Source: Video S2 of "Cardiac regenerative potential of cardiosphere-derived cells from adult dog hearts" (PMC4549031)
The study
The authors grow cardiosphere-derived cells (CDCs) from dog heart tissue and compare them with dog bone-marrow mesenchymal stem cells (MSCs). One test asks whether factors the cells release into the medium affect other cells: neonatal rat cardiomyocytes are cultured for 3 days on fibronectin-coated plates in CDC-conditioned medium, MSC-conditioned medium or plain serum-free IMDM.

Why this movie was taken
It is the plain IMDM control of a set of three movies, one per medium, used to compare contractility. It shows unlabelled live rat cardiomyocytes in a single greyscale transmitted-light panel; there is no fluorescent marker. The exact optics, frame interval, playback speed, scale and time in culture at filming are not stated for the movie. There is no printed clock or scale bar. The cross and pen-like icon near the centre of the first frame looks like a screen pointer, not part of the sample. Many of the 101 frames are duplicates (about 30 are distinct).

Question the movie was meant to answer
Do cardiomyocytes kept in plain medium contract, and if so which cells, how often and how strongly?

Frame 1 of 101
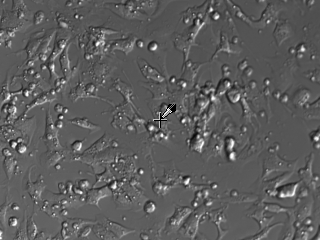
Neonatal rat heart cells are being kept in plain serum-free IMDM, without any factors released by stem cells, to see what beating they manage on their own. A cardiomyocyte shortens when an action potential opens L-type calcium channels, the entering calcium triggers more release from the sarcoplasmic reticulum, and myosin pulls on sarcomeric actin; pumps and sodium-calcium exchange then clear the calcium and the cell relaxes. Many neonatal cells fire spontaneously, and gap junctions let neighbours beat together, while integrins gripping fibronectin turn shortening into a visible tug.

Here the culture is sparse and fragmented. Spindle-shaped and angular cells have spread and reach out thin processes, but wide cell-free gaps separate many of them, so electrical coupling is probably patchy and any beating may stay local. Many rounded, refractile bodies sit among or on them; these are probably dead, dying or poorly attached cells, as serum withdrawal would favour, though viability is not marked. Some granular spread cells may be fibroblasts, which shape alone cannot exclude. The thickest cluster, just beside the pointer, is a plausible site for contractile cells, but a single frame cannot show whether anything beats: that needs repeated, reversible shortening.

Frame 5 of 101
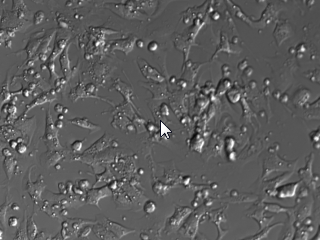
The heart cells cannot yet be judged, because no biological time passes between these two moments: the culture is the same still image, and only the screen pointer has changed and moved. The domed cell that now appears near the centre is not a new arrival or a contracting cell; the pointer icon had been covering it.

The matching outlines of the spread cells, their thin processes and the rounded bodies on the thick cluster therefore say nothing about beating. A cardiomyocyte spends much of each cycle relaxed, so separate moments are needed to catch one shortening. The questions stay open: whether these cells fire, whether firing releases enough calcium, and whether the force can move their attachments.

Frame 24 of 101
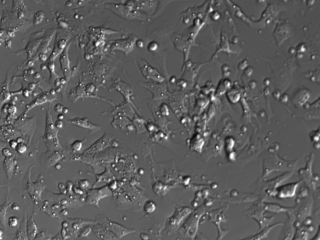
The heart cells get their first true second look here, since the culture image stayed frozen until this frame, and they show no shortening. The thick cluster beside the centre keeps the same outline, with its processes and the rounded bodies on it in place, and the bright pair of rounded bodies near it also looks unchanged. The small refractile bodies now seen beside the domed central cell were simply under the pointer. Two moments are too few to say anything about how often these cells beat; both could fall in the relaxed part of a cycle.

If the cells prove quiet, lack of calcium or fuel is an unlikely cause, since IMDM normally supplies both calcium and glucose. Missing serum is a more likely one: neonatal rat cardiomyocytes in another serum-free medium beat significantly more slowly than in serum (PMC4190898). Serum-free culture may also leave too few healthy, well-coupled myocytes, or myocytes too weak to move their attachments, and some still cells may be fibroblasts that would not beat anyway.

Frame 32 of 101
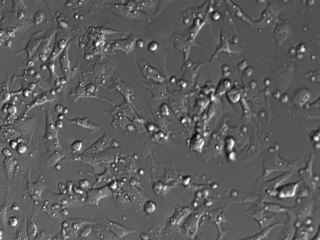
A cell or closely joined cells at the bright pair of rounded bodies probably give a first, weak beat in this interval. Around frame 30 the lower body of the pair widens toward the thick cluster, its bright face growing by about a fifth, and a faint crease opens across it; the upper body barely changes. By frame 32 it is almost back to its smooth, round shape. A rise and recovery this brief, without drift, fits a myocyte whose myosin shortens it and then lets go as calcium is cleared, though a loose body rocking once could look similar.

The thick cluster, the domed central cell and the spindle cells do not follow, so any excitation stays local or does not move its neighbours. A faint granular body between the cluster and the pair also shifts, but it slides steadily toward the cluster and does not return, so it is probably floating debris carried by fluid, not a twitching cell.

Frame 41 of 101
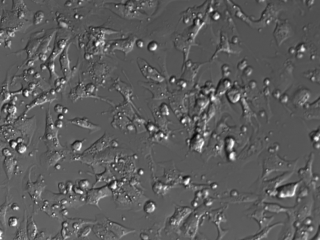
The heart cells stay mechanically quiet through this interval, and the bright pair that probably beat just before rests in its smooth, rounded shape. The thick cluster and the angular and spindle cells also keep their places, so no second contractile site appears. Resting between beats fits a myocyte that reaches threshold only now and then.

The faint body between the thick cluster and the bright pair keeps sliding toward the cluster, which makes its peaked upper edge look lower and flatter. The finer granular texture it started over stays where it was. A contracting cell would spring back; this body only advances, and other faint, out-of-focus bodies elsewhere in the field drift the same way. It is therefore probably debris carried by slow flow in the medium, and it says nothing about calcium release or force.

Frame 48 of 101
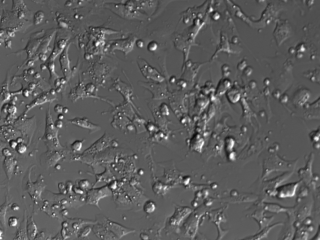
The heart cells add no beat over this interval. The bright pair rests in its rounded shape, and the thick cluster and the angular and spindle cells hold theirs, with no pull on their thin processes. The pause since the pair's one weak, probable beat is therefore lengthening, though a twitch short enough to fall between successive images could be missed.

The faint body between the cluster and the bright pair goes on gliding slowly toward the cluster without recoil, as floating debris would. A tiny round body in the gap beside the small central group is also very slightly displaced by the end, while the cell edges and bright rounded bodies nearby stay put; it is probably loosely attached debris jostled by thermal motion or fluid, not something tugged by a myocyte. Continued stillness fits weak or absent contractility in plain IMDM, but does not reveal whether electrical firing, calcium release or force generation is lacking.

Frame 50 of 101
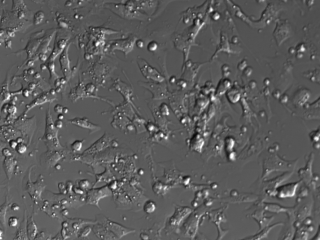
The heart cells do not visibly shorten over this single step between images. The group of spindle cells away from the thick cluster, whose long processes and attached rounded bodies should show even a modest pull, keeps the same spacing and curvature. The isolated spindle cell lying in open space nearby also keeps its length, and the bright pair near the cluster is still in its rounded, resting shape.

Because this is one step, possibly spanning little real time, it adds little evidence about how often the cells beat. It does show that neither the grouped spindle cells, the isolated one nor the pair is caught part-way through a contraction here. The spindle cells could be resting myocytes between rare beats, myocytes that are not firing or are too weak to shorten, or fibroblasts.

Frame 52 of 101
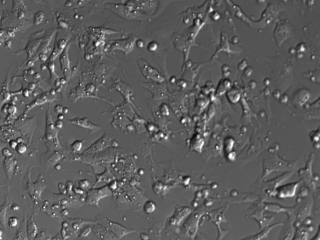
The bright pair near the thick cluster probably beats again here, harder than before. Its lower body widens toward the cluster and turns from smooth and round to angular and creased, as it did around frame 30, but its bright face now grows by about a third and the upper body joins in, its bright flank narrowing and straightening. The same deformation returning in the same place suggests a contractile unit, in which myosin bunches up a thick, poorly spread myocyte, or an underlying one pulls on attached bodies.

The larger deformation could mean more calcium release, or simply that this image caught the beat nearer its peak. The thick cluster, spindle cells and small round bodies nearby do not follow, which argues against stage movement and suggests little spread of excitation or force. Rocking of a loose body is less likely now that the pattern has repeated, but blebbing or rocking cannot be fully excluded.

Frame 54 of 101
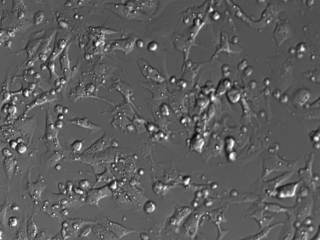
The bright pair relaxes, completing its second probable beat: the lower body, broad and creased a moment ago, narrows back to a smoother, rounder shape with only slight residual widening, and the upper one regains a more curved bright flank. The pair stays in place throughout, so drift is unlikely.

Reversal is what a myocyte should show as calcium is pumped back into the sarcoplasmic reticulum and out of the cell, myosin lets go of actin, and the elastic cell body springs back. Two similar deformations, each rising and mostly recovering within a single step between images, make blebbing in a dying cell unlikely and a loose rocking body less so. The thick cluster, the angular cells and the spindle cells stay still, so the contraction remains local. The two beats are about 22 frame numbers apart, but one interval on an unknown time base does not give a rate, and beats this brief could also fall between images.

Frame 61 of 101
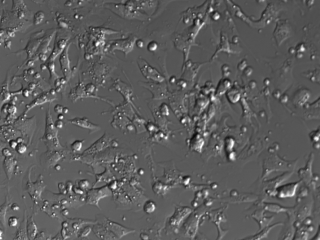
The cell or cells at the bright pair stay relaxed after their second probable beat: the lower body settles back to smooth and round, the upper one keeps its curved flank, and no further shortening appears. The return to rest was therefore not a brief pause within ongoing deformation. A body rocking freely in moving fluid might be expected to keep wobbling, so long stillness broken by brief, similar deformations favours discrete twitches, without proving them.

The quiet stretch now spans more frames than the shortening and recovery did. Together with the stillness between the two beats, this suggests infrequent firing, probably from a myocyte whose membrane drifts only slowly, or irregularly, to threshold between action potentials. The unknown frame interval and duplicates prevent a rate. The thick cluster, the spindle cells and the thick, ridged angular cell across the open gap also hold their shapes, so no other contractile site has emerged.

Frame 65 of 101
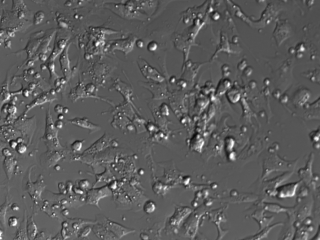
The heart cells stay mechanically quiet, with no third beat at the bright pair: its lower body remains compact and round, and any difference in the upper body's flank is too slight to call shortening. The pause after the second probable beat therefore lengthens, which fits a myocyte that rarely reaches threshold, or one that fires without enough calcium release to shorten visibly. The thick cluster and the ridged angular cell also hold their shapes, so neither shows sign of being recruited.

Near the small central group, a tiny, faint body in the cell-free gap shifts slightly toward those cells. The domed cell, the bright rounded bodies and the fine process nearby do not move with it, so no myocyte appears to be pulling on it. It is probably loose debris jostled by thermal motion or fluid, as I suggested for a similar body there earlier.

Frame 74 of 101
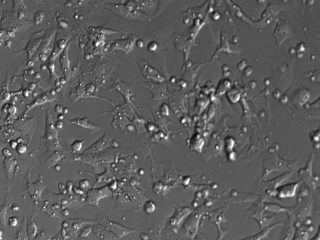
The heart cells stay mechanically quiet, and the bright pair does not beat again: its lower body remains compact and smooth, and the upper one keeps its curved flank throughout. The pause since the second probable beat is now, in frames, as long as the gap between the two beats, yet no third appears. Either the firing is irregular, or a beat fell between images; a steady rhythm at that spacing is not seen. In denser, spontaneously active heart-cell cultures intervals between beats also fluctuate and long pauses occur (PMC9541716), so irregularity alone would not be abnormal.

The ridged angular cell, the thin spread cells around it and the thick cluster also hold their shapes, so no other cell shows measurable shortening. The faint drifting body has now reached the cluster's edge and slightly veils it, which should not be mistaken for the cluster moving. Whether the still cells are failing to fire, firing too weakly to shorten, or are fibroblasts remains unresolved.

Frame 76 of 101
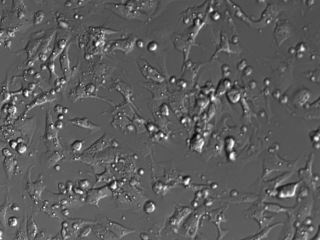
The heart cells remain mechanically quiet, with no third beat at the bright pair. Its lower body stays compact and smooth instead of broadening toward the thick cluster, and the upper body's flank differs too little to count as shortening. The earlier deformations appeared and reversed over steps as short as this one, so a comparable contraction could show here, but none does. That extends the pause without fixing a rate, and fits infrequent or irregular firing by a weak myocyte.

The thick cluster, the ridged angular cell and the thin cells around it also keep their edges and attachments, so there is no sign of excitation recruiting neighbours. Near the small central group, one tiny faint body in the cell-free gap shifts slightly while the rounded bodies and fine process beside it hold still. It is probably loose debris moved by thermal motion or fluid, not by a myocyte's pull.

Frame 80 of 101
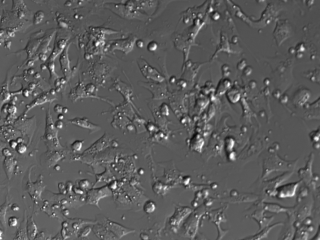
The heart cells stay mechanically quiet, and the bright pair does not add to its two probable beats: its lower body remains compact and the upper one keeps its curved flank. The group of spindle cells away from the thick cluster, a useful force gauge because rounded bodies ride on its long processes, also shows no pull, and the isolated spindle cell beside it keeps its length. Anchored cells that were shortening should drag on those processes or draw in their tips, so these cells are either resting, unable to generate measurable force, or fibroblasts.

The tiny faint body in the gap beside the small central group shifts by a very small amount, while the attached bodies around it stay put; it is probably still just jostled debris. The longer pause fits rare, local beating by one weak site, and adds nothing to support a sustained rhythm in plain IMDM.

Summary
Neonatal cardiomyocytes beat when an action potential admits calcium, the sarcoplasmic reticulum releases more, and myosin shortens the sarcomeres; gap junctions spread excitation, and fibronectin attachments turn shortening into a visible pull. In plain IMDM this culture is sparse, with wide gaps and many rounded, refractile bodies, some probably dead or dying, so coupling is probably patchy. Frames 1 to 23 hold one still image of the cells and frames 80 to 101 another, so only 28 separate moments are recorded. In two of them, frames 30 and 52, the bright pair of rounded bodies near the thick cluster deforms: the lower body broadens toward the cluster and creases, weakly at frame 30 and strongly at frame 52, when the upper body joins in. Each time it is almost recovered one image later, as a relaxing myocyte would be, so these are probably two local beats. No third is seen to frame 80, and the thick cluster, spindle cells and ridged angular cell never visibly shorten. A faint body near the pair glides steadily toward the cluster, as other faint bodies drift the same way; it is probably floating debris, not a twitching cell. Real times are unknown.

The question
The movie answers partly. Almost all cells in plain IMDM show no contraction. One site, the bright pair, probably contracts twice, about 22 frame numbers apart, the first time weakly. Nothing follows by frame 80, so visible beating is rare, local and weak, with no shared rhythm. A rate in beats per minute cannot be given, because frame interval and playback speed are not stated and beats lasting about one image could fall between images. The companion movies differ: in CDC-conditioned medium much of a denser field moves together at least five times, up to about 14% of the area changing in one beat, and in MSC-conditioned medium one weaker movement spans the field (about 2%), against about 0.3% here at a single site. With one field per medium and different cell density, this fits better contractility with CDC factors but does not prove it.

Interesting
First, the only probable beats come from poorly spread, rounded cells, while well-spread cells stay still. The spread cells may be fibroblasts, or myocytes that do not fire or are too weak. Confidence is moderate that the pair beats, since the same deformation repeats and reverses, but low about cell identity; troponin and vimentin staining of this same field after filming would identify the cells.

Second, the two beats differ in strength, and no third follows within an equal number of frames. Calcium release may vary from beat to beat, or the images may have caught the two beats at different phases. Confidence is low; fast calcium imaging with simultaneous motion tracking would separate these.

Third, immediate neighbours do not follow either beat. Excitation may not spread, or may spread to cells that cannot shorten. Confidence in the local stillness is fairly good, because even a 2% shortening of the thick cluster should have shown, but low in its cause. Voltage or calcium imaging, connexin-43 staining and field pacing would separate failed coupling from failed contraction; caffeine would test calcium stores.

